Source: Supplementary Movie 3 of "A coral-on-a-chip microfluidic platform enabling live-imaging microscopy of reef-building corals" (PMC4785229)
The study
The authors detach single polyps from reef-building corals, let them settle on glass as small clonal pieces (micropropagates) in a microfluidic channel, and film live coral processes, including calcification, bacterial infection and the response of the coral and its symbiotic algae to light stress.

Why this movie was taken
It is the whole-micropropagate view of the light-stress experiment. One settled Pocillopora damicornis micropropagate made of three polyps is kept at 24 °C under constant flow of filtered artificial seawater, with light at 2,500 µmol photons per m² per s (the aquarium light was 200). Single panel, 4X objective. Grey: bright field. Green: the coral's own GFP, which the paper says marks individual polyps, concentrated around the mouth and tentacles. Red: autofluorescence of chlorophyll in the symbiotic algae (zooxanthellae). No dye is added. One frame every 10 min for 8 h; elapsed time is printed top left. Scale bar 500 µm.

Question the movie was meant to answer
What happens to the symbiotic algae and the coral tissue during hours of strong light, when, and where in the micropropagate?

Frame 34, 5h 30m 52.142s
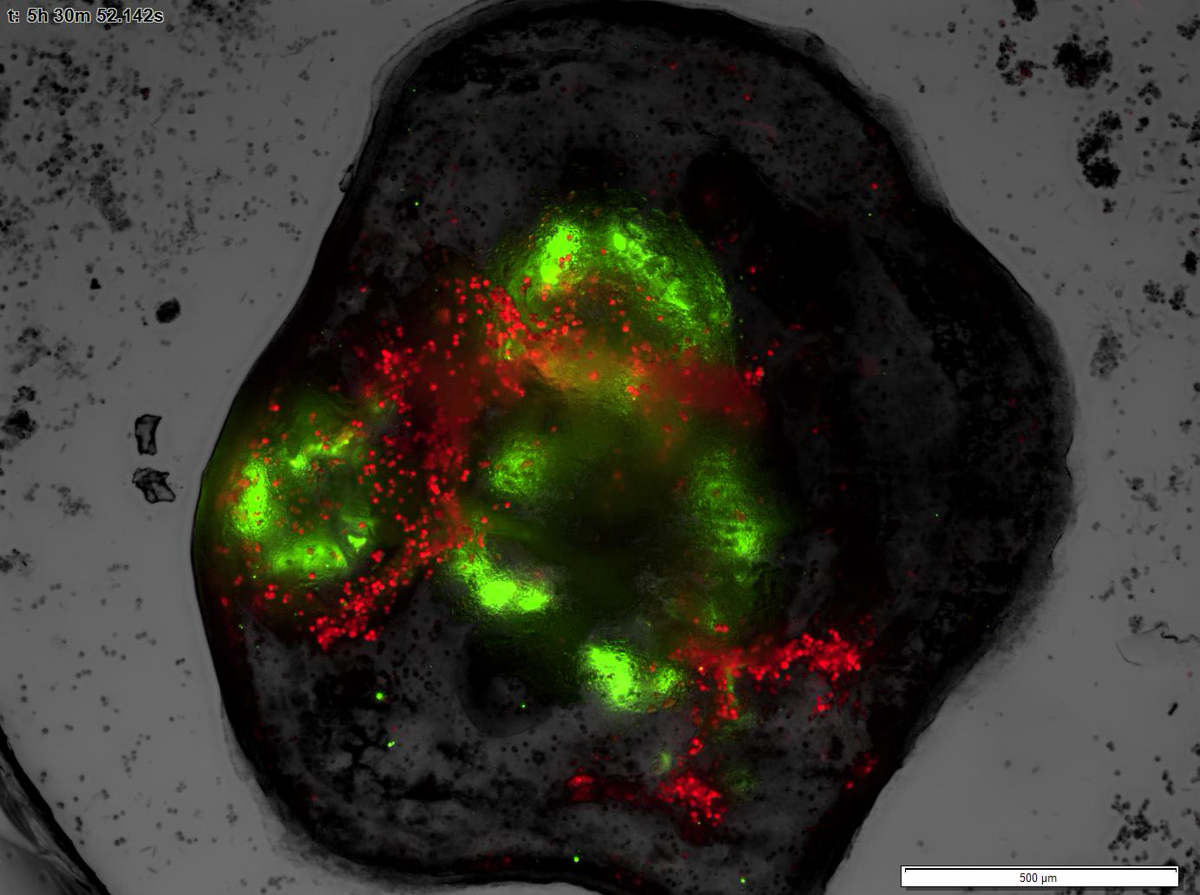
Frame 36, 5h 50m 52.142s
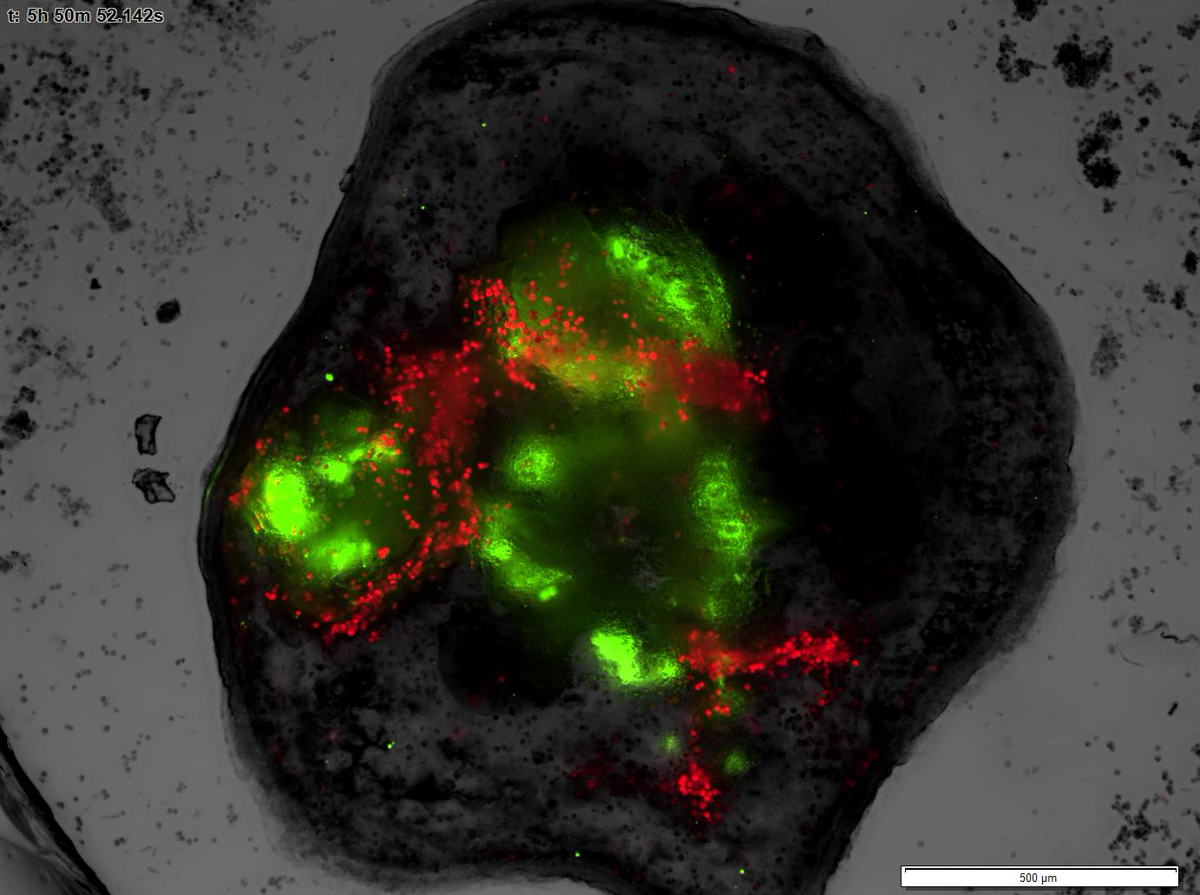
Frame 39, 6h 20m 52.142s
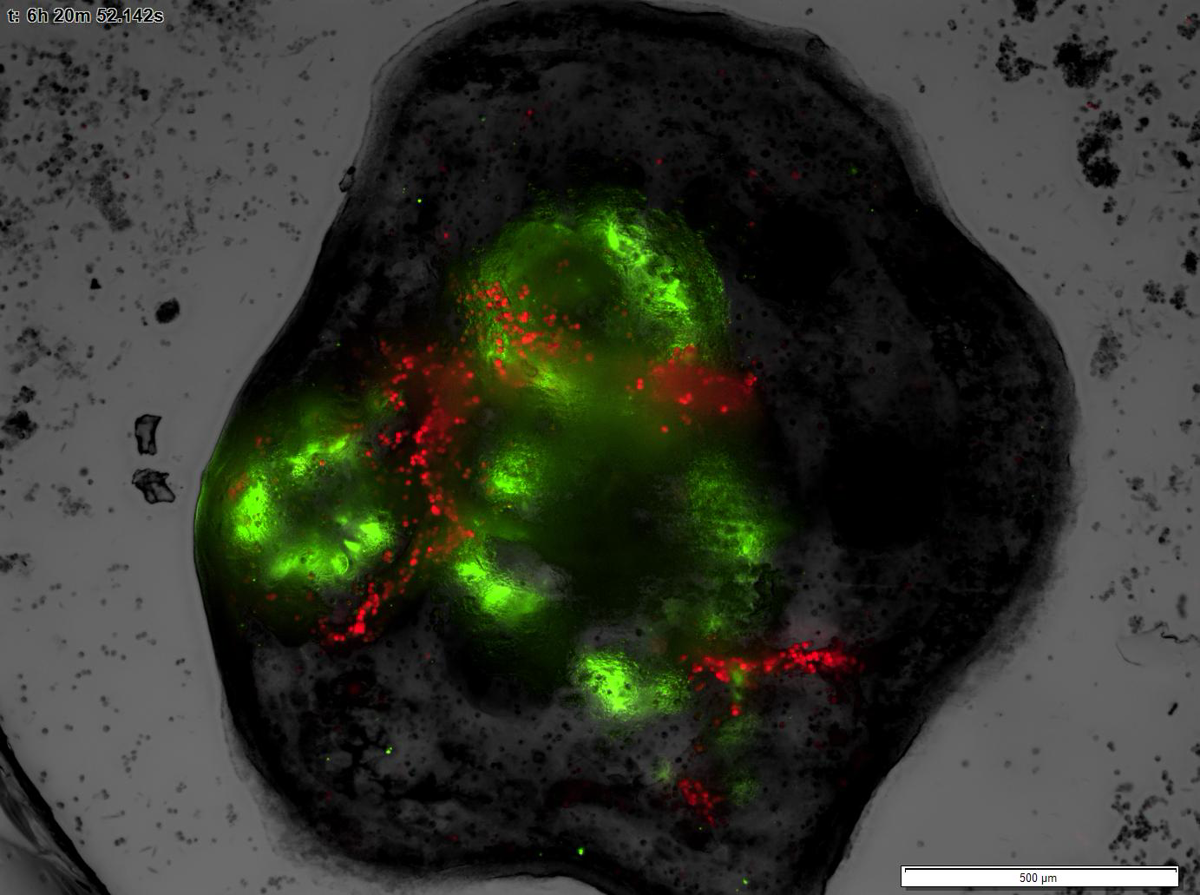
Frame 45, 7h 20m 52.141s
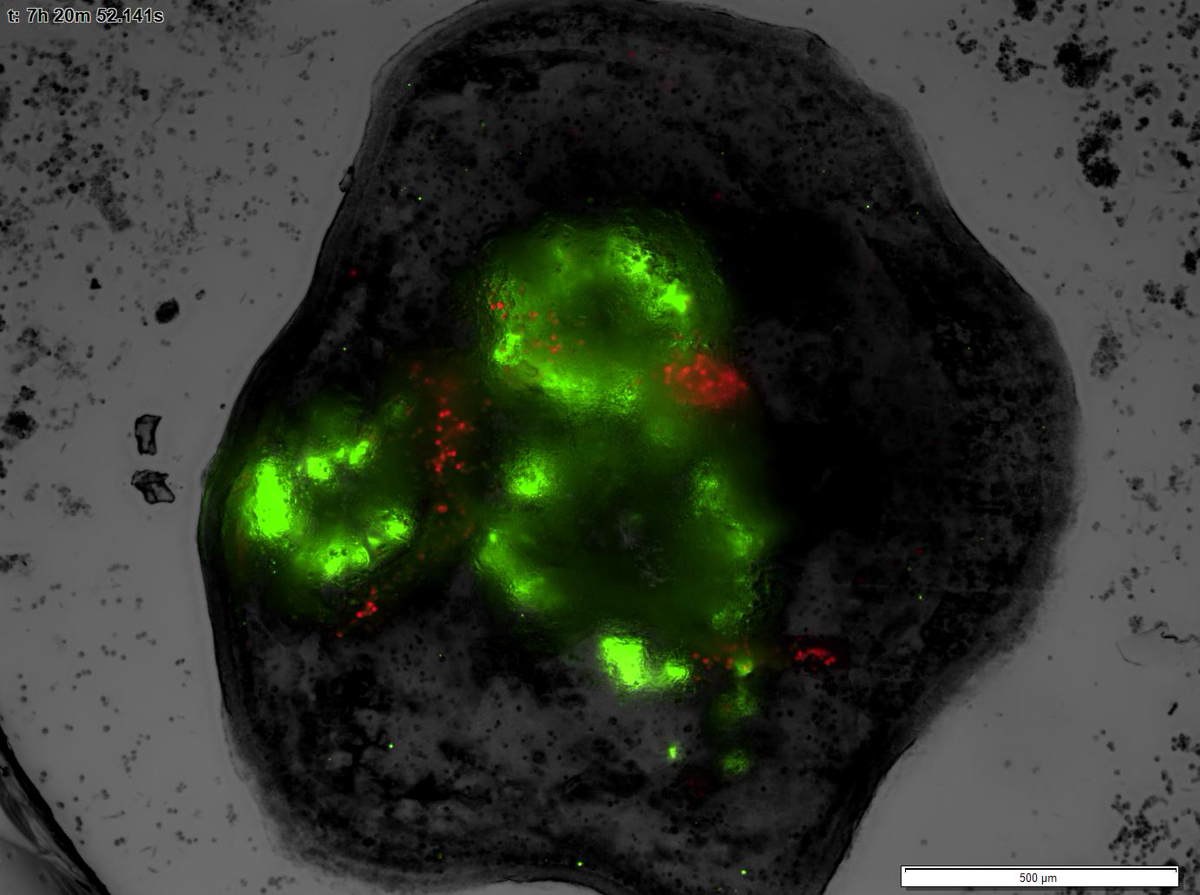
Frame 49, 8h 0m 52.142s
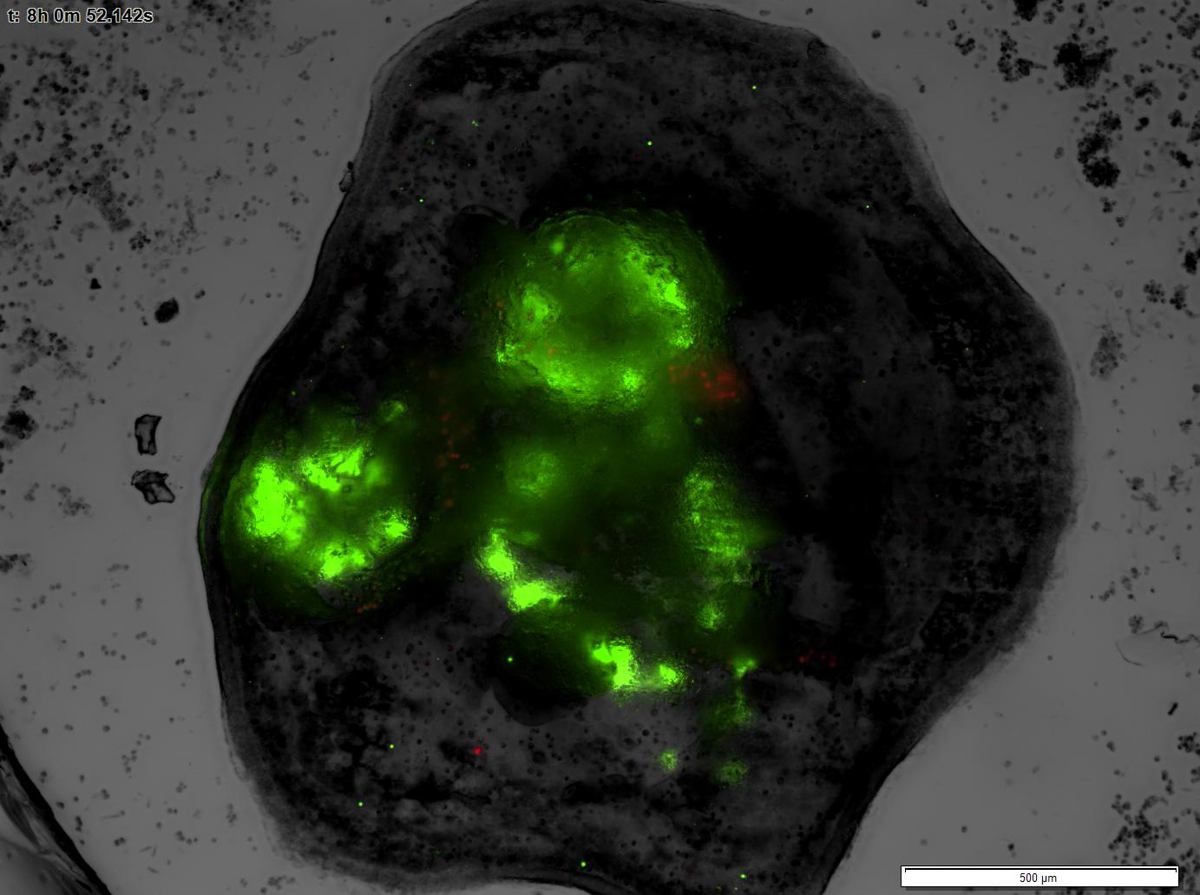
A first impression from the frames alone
A row of GFP spots appears outside the three recognised polyps where algae have faded. Seen: a faint GFP spot or two is visible beside the lower-right algal strand by about 5 h 10 min to 5 h 30 min. By 7 h 20 min to 7 h 40 min several spots form a row toward the margin, and some remain at 8 h. The earlier notes do not describe this structure. Background: in this coral GFP marks mouths and tentacles. Inference: this could be a polyp bud, mesenterial tissue or a GFP-rich fold that dense algae had masked, or GFP newly made in stressed coenosarc. A thick bud or fold would also explain why algae lasted so long there. Tissue moving into focus could contribute.

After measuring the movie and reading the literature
Green spots beside three polyps predate algal loss
A small group of four green spots beside the three known polyps of one coral piece is visible hours before the algae over it fade, two of the four from the first minutes, and two of the four move with the central polyp, so it is probably existing polyp tissue such as tentacles or a small bud, although what it is and why it brightens were not tested.

What could not be tested comes first: no raw GFP channel, no z-stack, no later day, no dim-light control, and none of three other movies shows a comparable field. This is one group of four spots in one coral piece.

The first reader saw a row of GFP spots appear at lower right after about 5 h. The spots are real, but they do not first appear then. Subtracting bright field from green shows three on a near-vertical line (A, B, C) and a fourth, L, about 130 um left of C. All four are seen before frame 32, but only A (12 of 12 frames) and L (6 of 12) in the first two hours; B and C are not convincingly there until frame 13. From then each beats clean coenosarc in 28 to 34 of 37 frames.

Two of the four spots, C and L, clearly step together (rho 0.93 over 24 steps) and with the central polyp's lower tentacle (0.79 and 0.87). Debris and one basal coenosarc patch stay still. Template matching gives weaker values, and A and B do not co-move significantly. C and L thus look like mobile tissue linked to the central polyp.

Why the spots brighten is open. In frames 13-49 green rises as red falls, and all three polyps brighten too, which suits unmasking. But C first appears while its local red is still rising. Red is chlorophyll fluorescence, not algal density, and the overlay is clipped and compressed. Some increase in GFP itself cannot be excluded.

Identity is inferred. In this coral the paper assigns GFP to mouths and tentacles. Red at the group halves at frame 33, later than in five of five chosen coenosarc regions (19-26) and near the central polyp (32). Yet it peaks at frame 27, later than in all three polyps, so it does not simply follow them. Late bright-field darkness is not specific. I put outlying tentacles of the central polyp at 40% and a small fourth polyp at 35%; no mouth is seen. Filaments and new coenosarc GFP are less likely.

The source paper prints the spots in Fig. 4c at 5 h and 8 h, unlabelled and undiscussed in the passages read. Extra polyps are ordinary in reattached P. damicornis, and host pigment commonly persists in bleaching. What remains is a modest correction: earlier onset, and a late algal strand that lies over polyp-like tissue instead of plain coenosarc.

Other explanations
1. Outlying tentacles of the central polyp (about 40%): for, C and L step with its lower tentacle spot (0.79, 0.87) and more weakly with its right arc (0.63, 0.53), and A touches its edge; against, C lies about 170 um beyond A, and L and C are side by side.
2. Small fourth polyp or bud (about 35%): for, arc or ring-like layout, late algal clearance; against, no mouth, motion tied to the central polyp, 2 of 4 spots not clearly co-moving.
3. Mesenterial filaments (about 10% for the group, more for L): for, L is rod-like and comes and goes; against, B and C hold stable places for hours and the paper assigns GFP to mouth and tentacles.
4. GFP newly made in stressed coenosarc (about 10% as origin, perhaps 25-30% as a contribution to brightness): for, B and C were not detected before 2 h, brightness first rises while red rises, and the row/polyp ratio rises; against, A and L are there early and no comparable patch appears elsewhere in bleached coenosarc.
5. Display scaling, clipping or colour compression: certainly affects the apparent rise, since polyps rise as well; cannot create localised moving spots. As the sole cause below 3%.
6. Drifting particles, stage drift (debris under 3 px) or focus change alone: below 3%.

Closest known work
Nearest: PMC4785229 (opened), the same data; Fig. 4c already prints the spots and assigns GFP to mouths and tentacles. New here is only the timing (seen before frame 32), the motion of C and L, and that the late lower-right algal strand lies over this group. PMC12649638 (opened, passages): reattached P. damicornis gain new polyps (control 3.2 at day 15, 6.1 at day 60), so an extra small polyp would be ordinary; no GFP or bleaching imaging in the passages read. PMC7181858 (opened, passages): confocal GFP and chlorophyll of single P. damicornis polyps; no budding or bleaching series in those passages. PMC9723675 (opened, passages): GFP of P. damicornis polyps under infection, stable or falling. PMC5258690 (opened, passages): host pigments often remain present during bleaching. PMC10902222 (opened, passages): cites colourful bleaching by GFP-like pigments. PMC7276440 (not opened, abstract only): budding pattern of P. damicornis by CT.

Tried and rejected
First null windows overlapped central-polyp tentacles and inflated the 99% line; replaced by a mask excluding late GFP. Template tracks of A (0.82), top polyp (0.74) and three coenosarc patches (0.52-0.75) are weak, so the lack of correlation with the top polyp is weak evidence; C's track itself jumps once. B centroids are limited by the window. A shifts from about x 727 early to 741 late, so early and late A may not be the same point. Red intensity is not algal density, since chlorophyll fluorescence doubled in the paper's Fig. 4e; it cannot cleanly test unmasking. Late bright-field darkness was dropped as evidence of thickness because distant coenosarc is as dark. A mouth was looked for in late bright field and not seen; at 4X this excludes nothing. The claim in my first draft that the spots follow a polyp bleaching timetable was narrowed.

